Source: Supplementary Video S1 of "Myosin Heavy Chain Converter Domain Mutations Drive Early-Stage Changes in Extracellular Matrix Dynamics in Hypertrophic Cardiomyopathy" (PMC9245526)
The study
The authors base-edit human induced pluripotent stem cells (hiPSCs) to carry myosin heavy chain converter-domain mutations linked or possibly linked to hypertrophic cardiomyopathy, differentiate them into cardiomyocytes in 2D culture on Matrigel, and compare them with the unedited isogenic control at days 15, 30, 45 and 60 of differentiation.

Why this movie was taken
It sets the morphology and spontaneous beating of MYH7 R723C/MYH6 R725C double-mutant cardiomyocytes beside those of isogenic controls. The frames are greyscale and look like transmitted light, with no fluorescent marker mentioned. Two fields are shown side by side, left and right; which is mutant and which is control is not labelled in the frames seen and not stated. The first and last frames show different fields, so the file probably joins several clips, perhaps from different days; this is not confirmed. Many frames are repeats. No time interval or scale bar is given.

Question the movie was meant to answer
How do the appearance of the culture and the spontaneous beating compare between the two sides?

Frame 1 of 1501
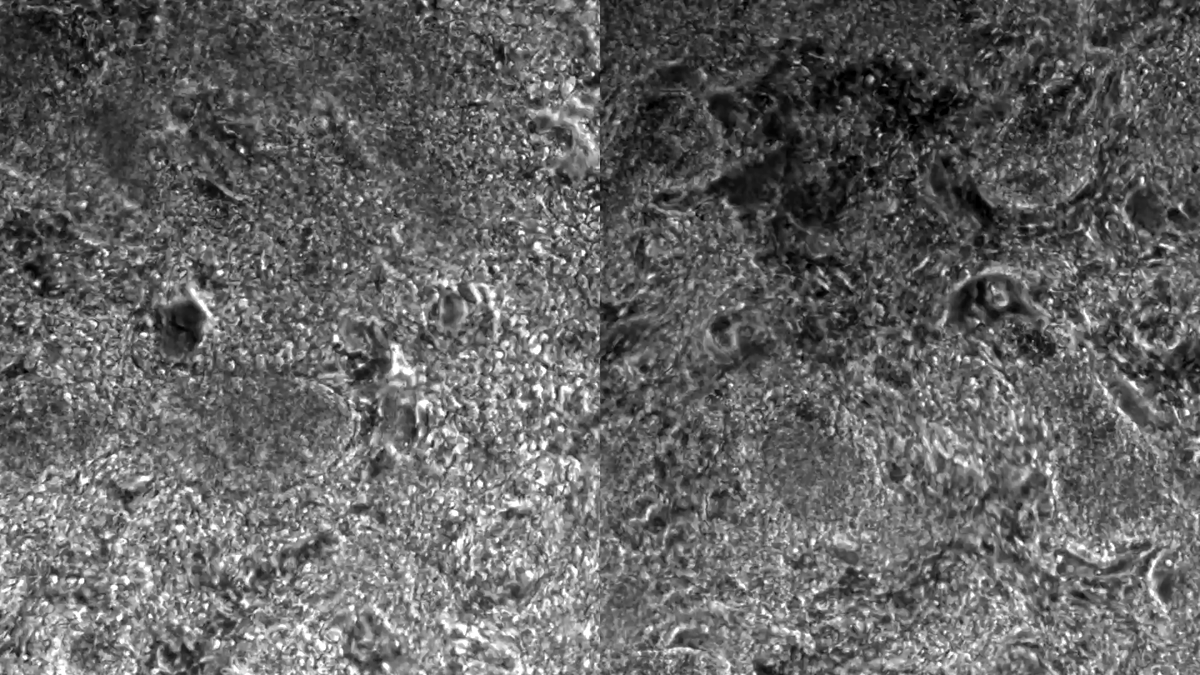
Both fields hold dense sheets of hiPSC-derived cardiomyocytes on Matrigel, built to contract without outside pacing. In such immature heart muscle generally, membrane currents and calcium cycling trigger spontaneous action potentials, gap junctions pass them from cell to cell, and released calcium binds troponin so that myosin can pull on actin. The converter domain couples myosin's ATP-driven changes to the swing of its lever arm, so R723C in MYH7 could alter force or its timing. These young cells usually express much MYH6 as well as MYH7, which is probably why the equivalent R725C was added: otherwise normal alpha-myosin could mask the effect.

The cells are packed almost to confluence on both sides, so closely that few individual outlines can be traced in this unstained view. The left culture is a fairly even, cobbled layer with a few small gaps or raised clusters. The right culture is less uniform, with smooth-floored, curved-edged openings and streaks of elongated texture beside finer patches, possibly where tension has pulled the sheet apart or non-muscle cells have spread. Patchy seeding could do the same, and the genotypes are unlabelled. One still cannot show beating; the test is how far, how often and how synchronously each sheet moves.

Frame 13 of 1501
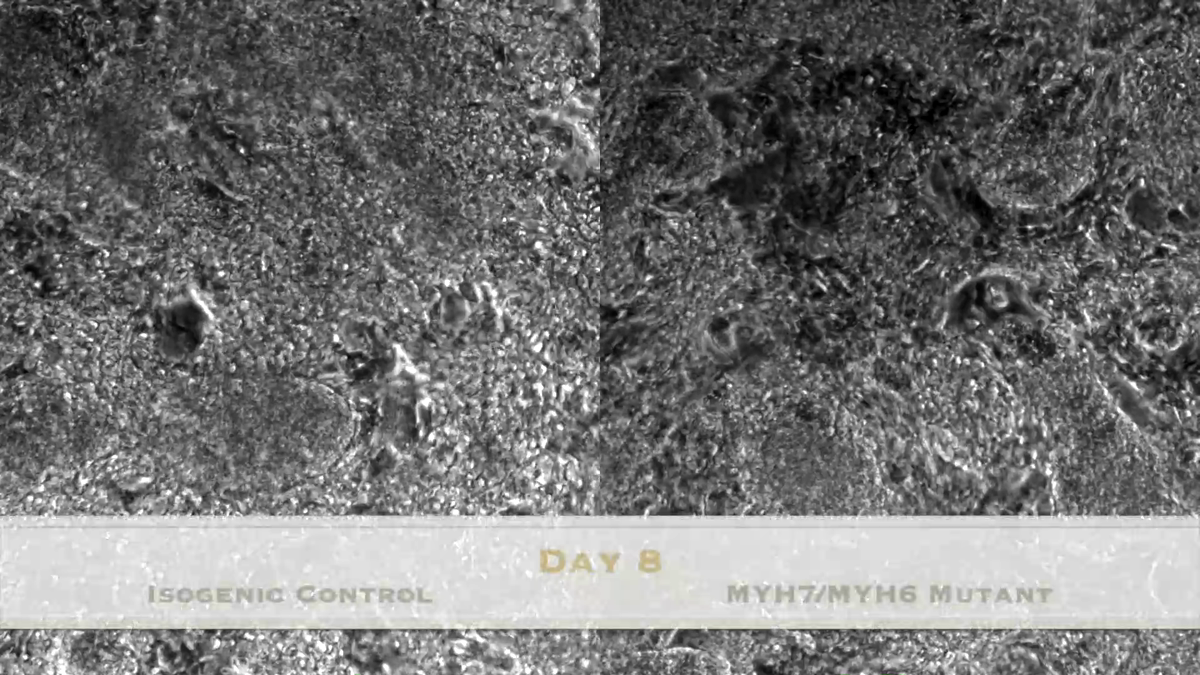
Both day 8 cultures, now identified as isogenic control on the left and MYH7/MYH6 double mutant on the right, are already contracting. The mutant is moving within the first few frames: tissue beside and below its ring-like mound shifts together and is springing back by the end. The control starts a separate twitch at about frame 10, strongest around its raised clusters, while its upper sheet hardly moves. Because the two sides move at different moments, the motion belongs to the cells and not to the picture as a whole.

In similar differentiations, beating often begins around days 7–10, as sarcomeres assemble and calcium cycling couples to them. MYH6 usually outweighs MYH7 this early, so R725C in alpha-myosin would probably carry much of any early effect. My first note called these sheets cardiomyocytes too simply: at day 8 they probably still include progenitors and non-muscle cells, which would fit the control's quiet region and could also explain the mutant's uneven layer.

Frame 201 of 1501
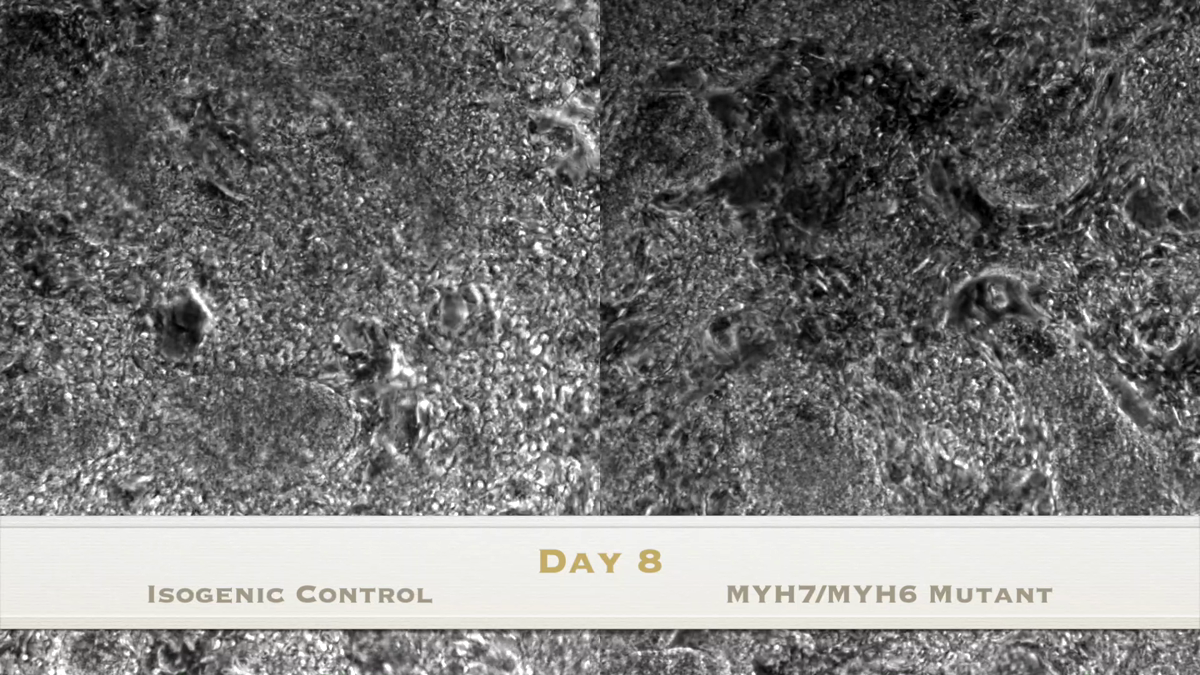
Both day 8 cultures beat rhythmically. The control twitches about every 19 frames and the mutant about every 25, so the mutant is the slower pacemaker here, and the two rhythms drift in and out of step as separate dishes should. In the control, the cobbled cells around the raised clusters make the largest excursion while the upper sheet barely moves. In the mutant, motion is spread more widely, largest in the tissue flanking and below the ring-like mound.

Moving patches within each field keep one shared interval, as expected if gap junctions spread each action potential through a common sheet. After each twitch the cells return close to their starting places: calcium is pumped back, myosin lets go of actin, and Matrigel and neighbours pull the layer back.

The mutant's openings keep their outlines apart from this cyclic motion, so the sheet is not visibly tearing. Displacement depends on anchorage as well as force, so it does not rank the two genotypes for strength.

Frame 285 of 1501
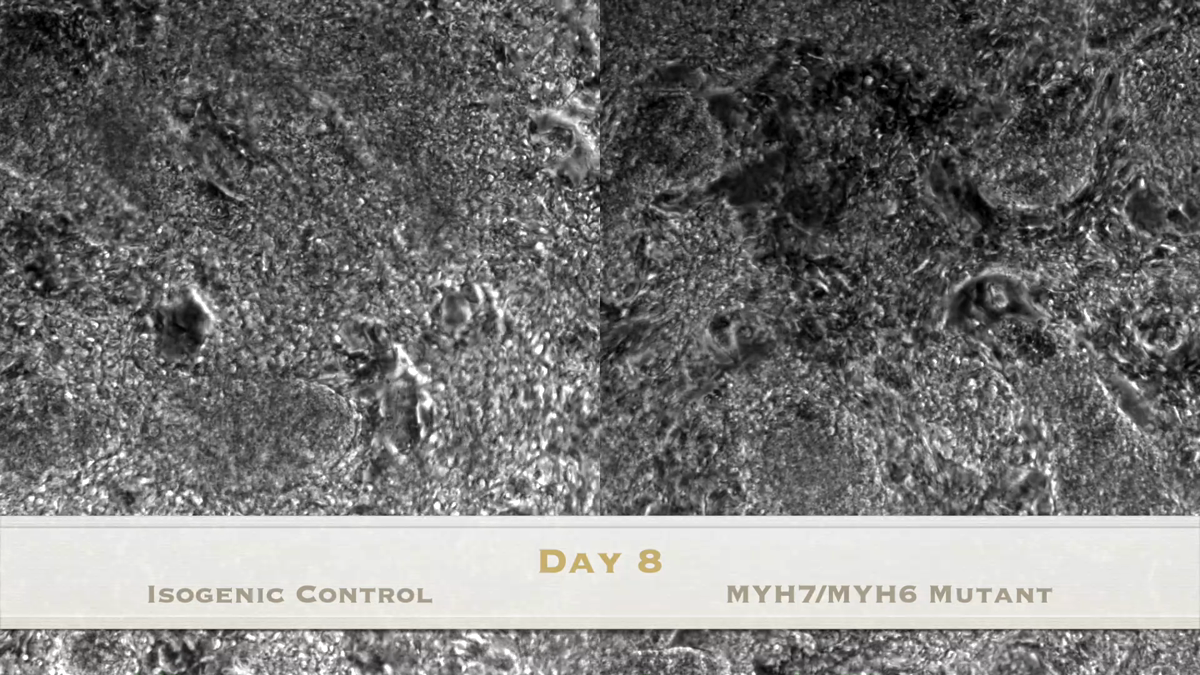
Both day 8 sheets keep up their spontaneous rhythms. The control completes four beats and is rising into a fifth, whose pull accounts for the parallel smearing of the cobbled cells between its raised clusters in the latest view. The shared direction across many neighbours fits calcium-activated myosin shortening a coupled patch, with passive tissue around it tugged along. The upper part of the control stays nearly still, so contracting muscle is probably concentrated in one region at this age.

The mutant is beating too, though its ring-like mound and openings keep their general shape: the tissue around them moves through three full beats and reaches the peak of a fourth. The sides coincide at the start of this stretch, fall out of step, then nearly coincide again, which shows independent pacemakers. The control's interval stays near 19–20 frames and the mutant's near 25, so rate already differs in this pair of fields, while force cannot be read from displacement alone.

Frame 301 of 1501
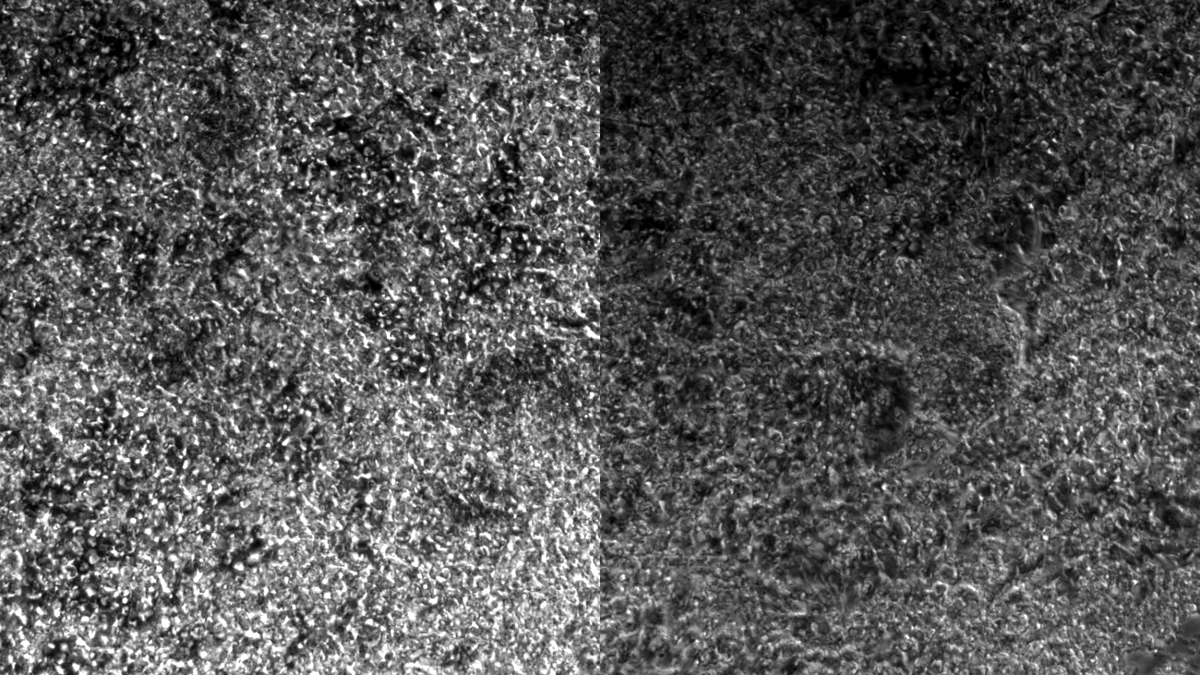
Both day 8 cultures finish a beat before the movie cuts to new fields. The control's cobbled cells spring back to their resting places within about ten frames of the pull, so that streaking was a true contraction with relaxation: calcium returns to the sarcoplasmic reticulum, myosin detaches, and the stretched surroundings recoil. The mutant is also part-way through a beat and is still moving as the clip ends.

The abrupt change is a different sample or day, not the sheets remodelling. If the sides keep their order, the new control is a dense carpet of small, refractile, grainy cells, and the mutant is a flatter, more continuous layer with one dark depression and a curved ridge. The mutant's earlier openings and mounds are absent here, which favours local seeding or differentiation over a fixed effect of the mutations. The control's graininess could reflect tighter packing, rounded cells or dead cells on top, though brighter illumination exaggerates it. One view says nothing about beating.

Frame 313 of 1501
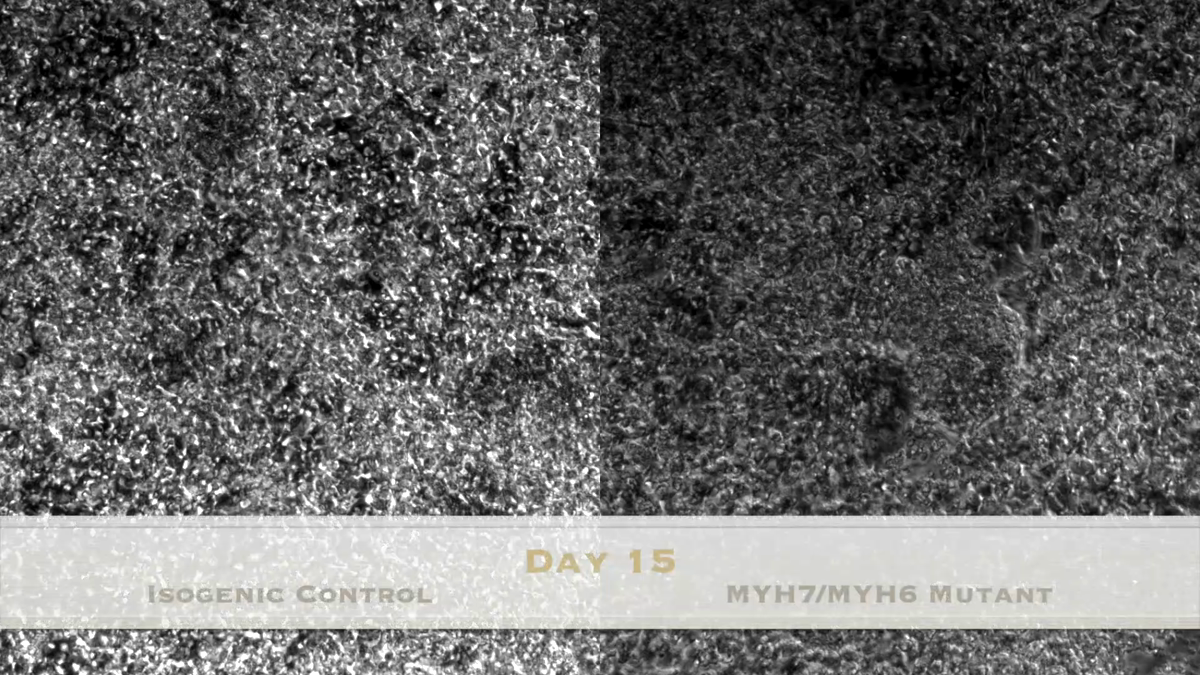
These are now confirmed as day 15 cultures, with the isogenic control and the double mutant still on the same sides, so the sheets are a week further into differentiation than the day 8 pair. Neither makes a beat I can identify over this short interval: the control's refractile, grainy cells keep their arrangement, and the mutant's dark depression, curved ridge and nearby streaks stay put, with no shared pull among neighbouring cells. This is too brief to tell diastolic rest from quiescence.

By this age, in similar differentiations, cardiomyocytes usually have better-organised sarcomeres and beat spontaneously, and alpha-myosin from MYH6 often still forms much of the motor pool. R725C should therefore remain relevant, while MYH7 R723C probably gains influence as beta-myosin rises. The mutant has built a largely continuous layer, so the mutations do not prevent dense sheets from forming, although the layer alone does not show how many of its cells are cardiomyocytes.

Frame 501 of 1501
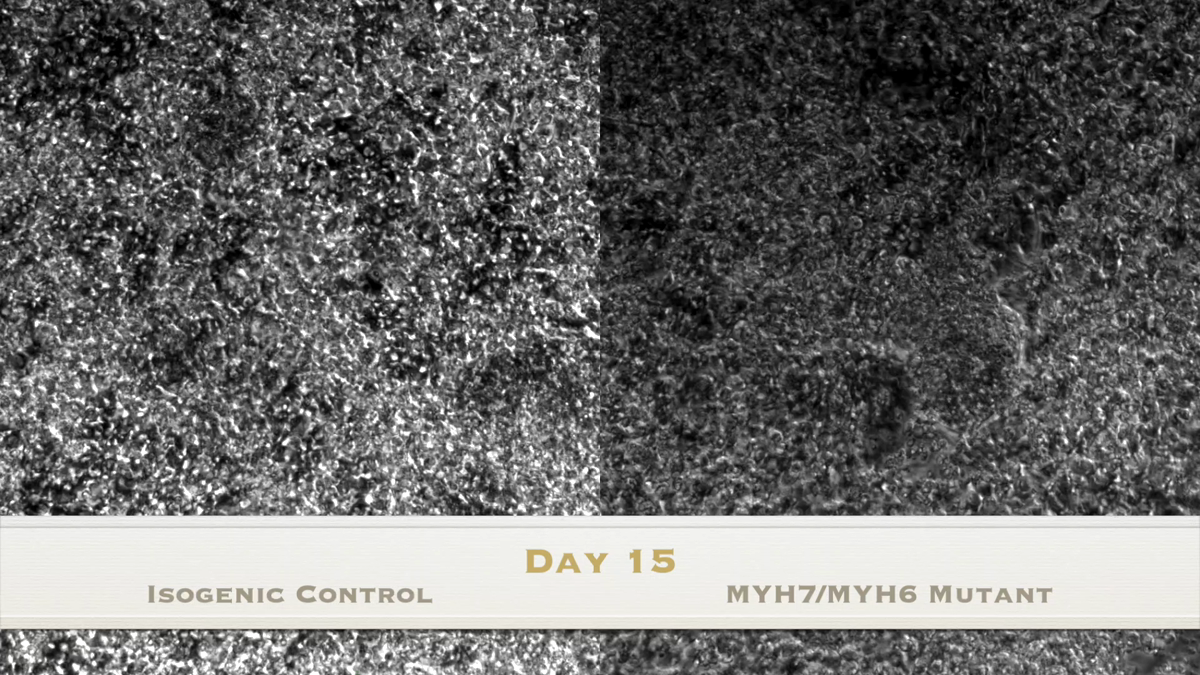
Both day 15 cultures beat, and the mutant does so half as often. The control completes four beats about 48 frames apart; the mutant completes two, about 93 frames apart. Nearly the whole mutant sheet takes part: tissue on the two sides of the region holding the dark depression and curved ridge pulls away from it and then returns, so that patch is stretched by its neighbours and may be less contractile or softer. The control's refractile cells move much less, and in small patches.

Each mutant contraction starts quickly, is held, and decays more gradually, as expected when myosin engages fast and lets go as calcium falls. It stays past half its excursion for about 24 frames, against about 16 in the control. Beats at long intervals are often longer in heart muscle generally, so this alone does not show impaired relaxation from the converter mutations. A larger excursion could mean more force, weaker attachment or a better-coupled sheet. Neither layer tears or stays displaced, so the motion is elastic.

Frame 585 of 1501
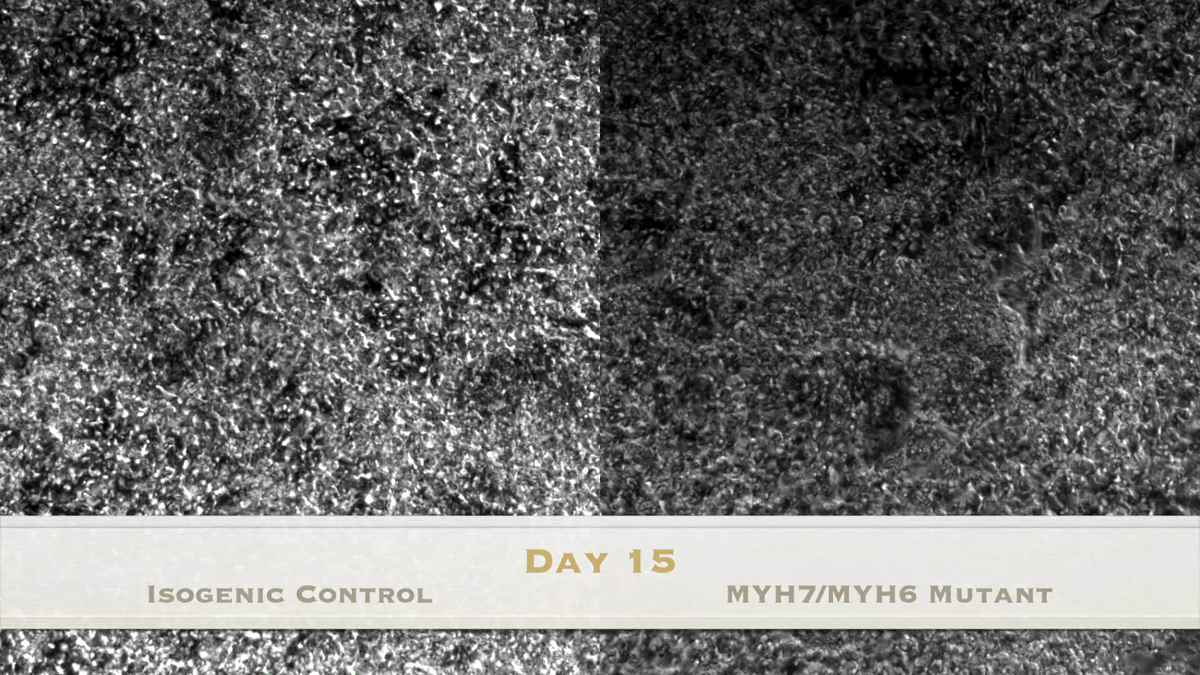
The day 15 mutant sheet makes one large, coordinated contraction, while the control makes two smaller ones. The change in the mutant's curved ridge and adjoining pocket is part of that beat: tissue across almost the whole field moves together, holds, and then relaxes back to the same place as calcium falls and myosin lets go of actin. Widely separated parts of the mutant move with one timing, to within a few frames, so the sheet is electrically coupled or mechanically pulled as a unit.

The control's beats remain about 48 frames apart, as in the previous stretch, and the mutant's long rest between beats is unchanged, so the difference in rate is stable. The control's refractile cells shift only slightly, possibly because a well-attached, evenly contracting layer pulls against itself with little net movement. Smaller displacement there therefore need not mean weaker muscle, and one field per genotype cannot assign the difference to the mutations.

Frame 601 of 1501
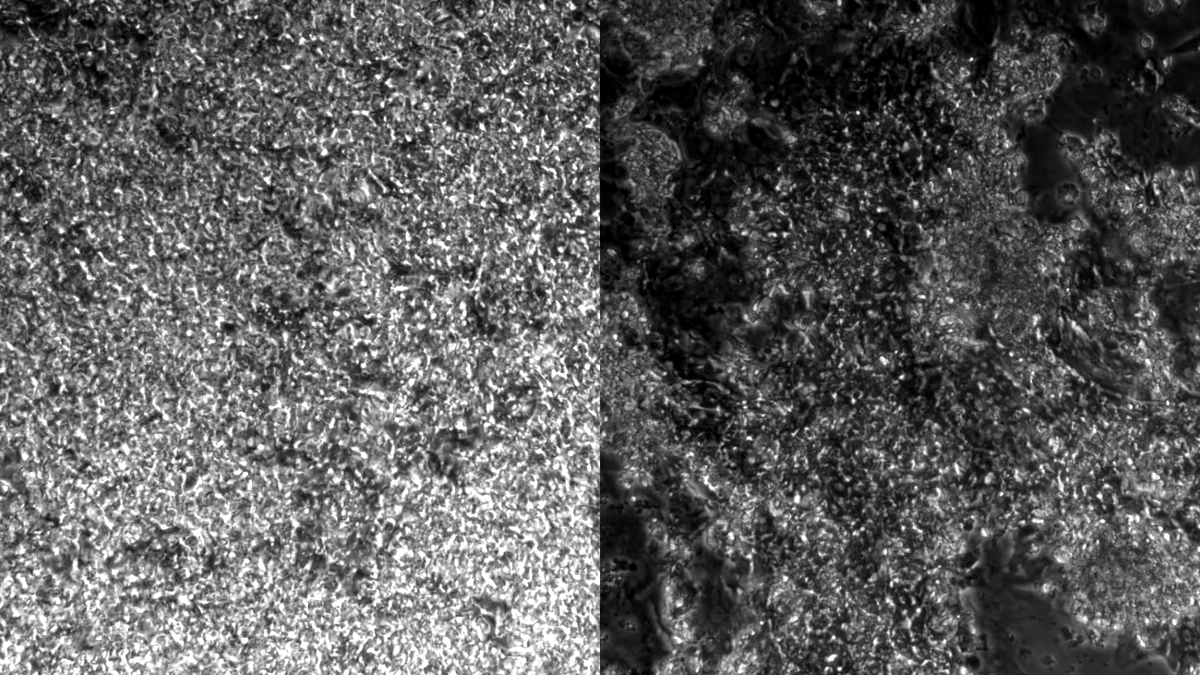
The day 15 control rests between beats, while the mutant starts another contraction just before the clip ends. The mutant's tissue around the depression and ridge holds still and then shifts together, about where its long rhythm predicts; relaxation is cut off.

The movie then cuts to new fields, probably an older time point, though no age or genotype is shown yet. If the sides keep their order, the control remains a closed carpet of tightly packed cells, while the mutant forms thick, grainy islands joined by bridges and separated by open, smooth areas. Thinly spread, probably non-muscle cells seem to occupy some of these openings, and fibrous streaks curve along one island's edge.

Such islands could form if contractile tension outweighs adhesion to Matrigel, so that muscle pulls away and compacts. Cell loss or patchy differentiation would look similar. The day 15 mutant sheet was continuous, so this is not a constant feature of the genotype, and the cut hides any retraction itself.

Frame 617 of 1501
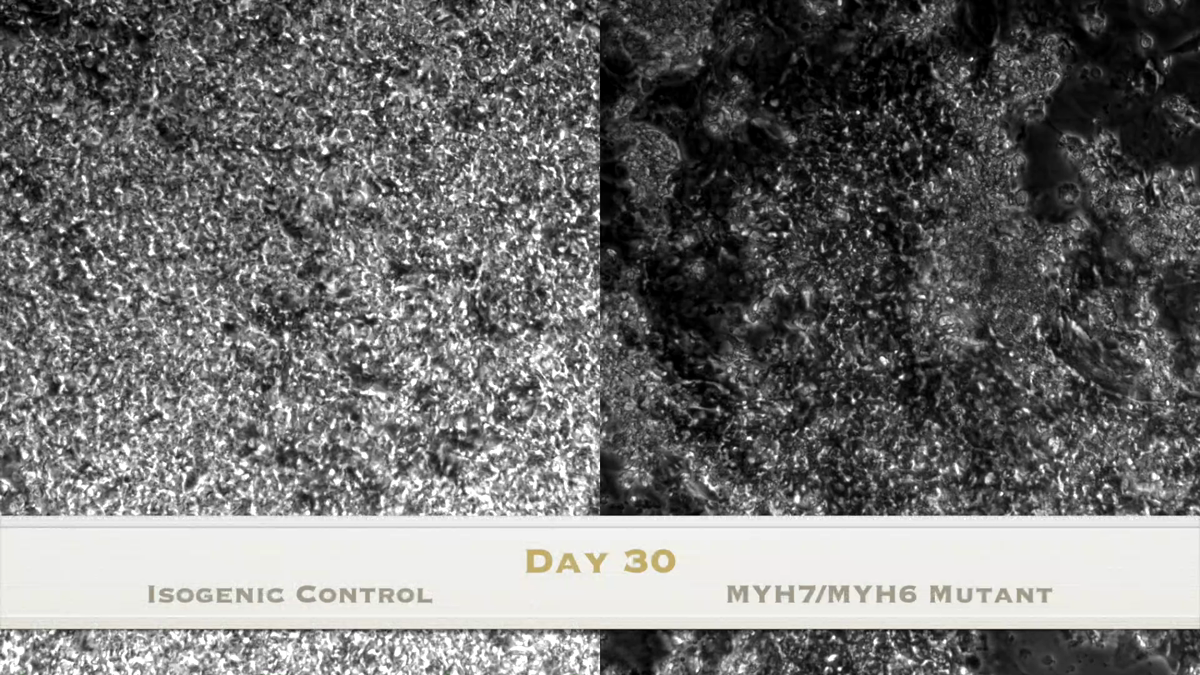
These are day 30 cultures, with the isogenic control and double mutant keeping their sides, so the island-forming layer is indeed the mutant. The control begins a beat late in this short interval: its packed cells hold still, then shift together across much of the field. The mutant's islands, bridges and fibrous edge streaks rest throughout, which at this length is simply diastole and not evidence of quiescence.

In similar differentiations, beta-myosin from MYH7 usually makes up more of the motor pool by this age, so R723C probably matters more than at day 15, with R725C still acting through the remaining alpha-myosin. Stronger pull or incomplete relaxation over two more weeks might therefore help gather the mutant into islands while the control stays closed. That remains a guess: the openings are not widening here, and one field per genotype cannot exclude cell loss, detachment or uneven differentiation.

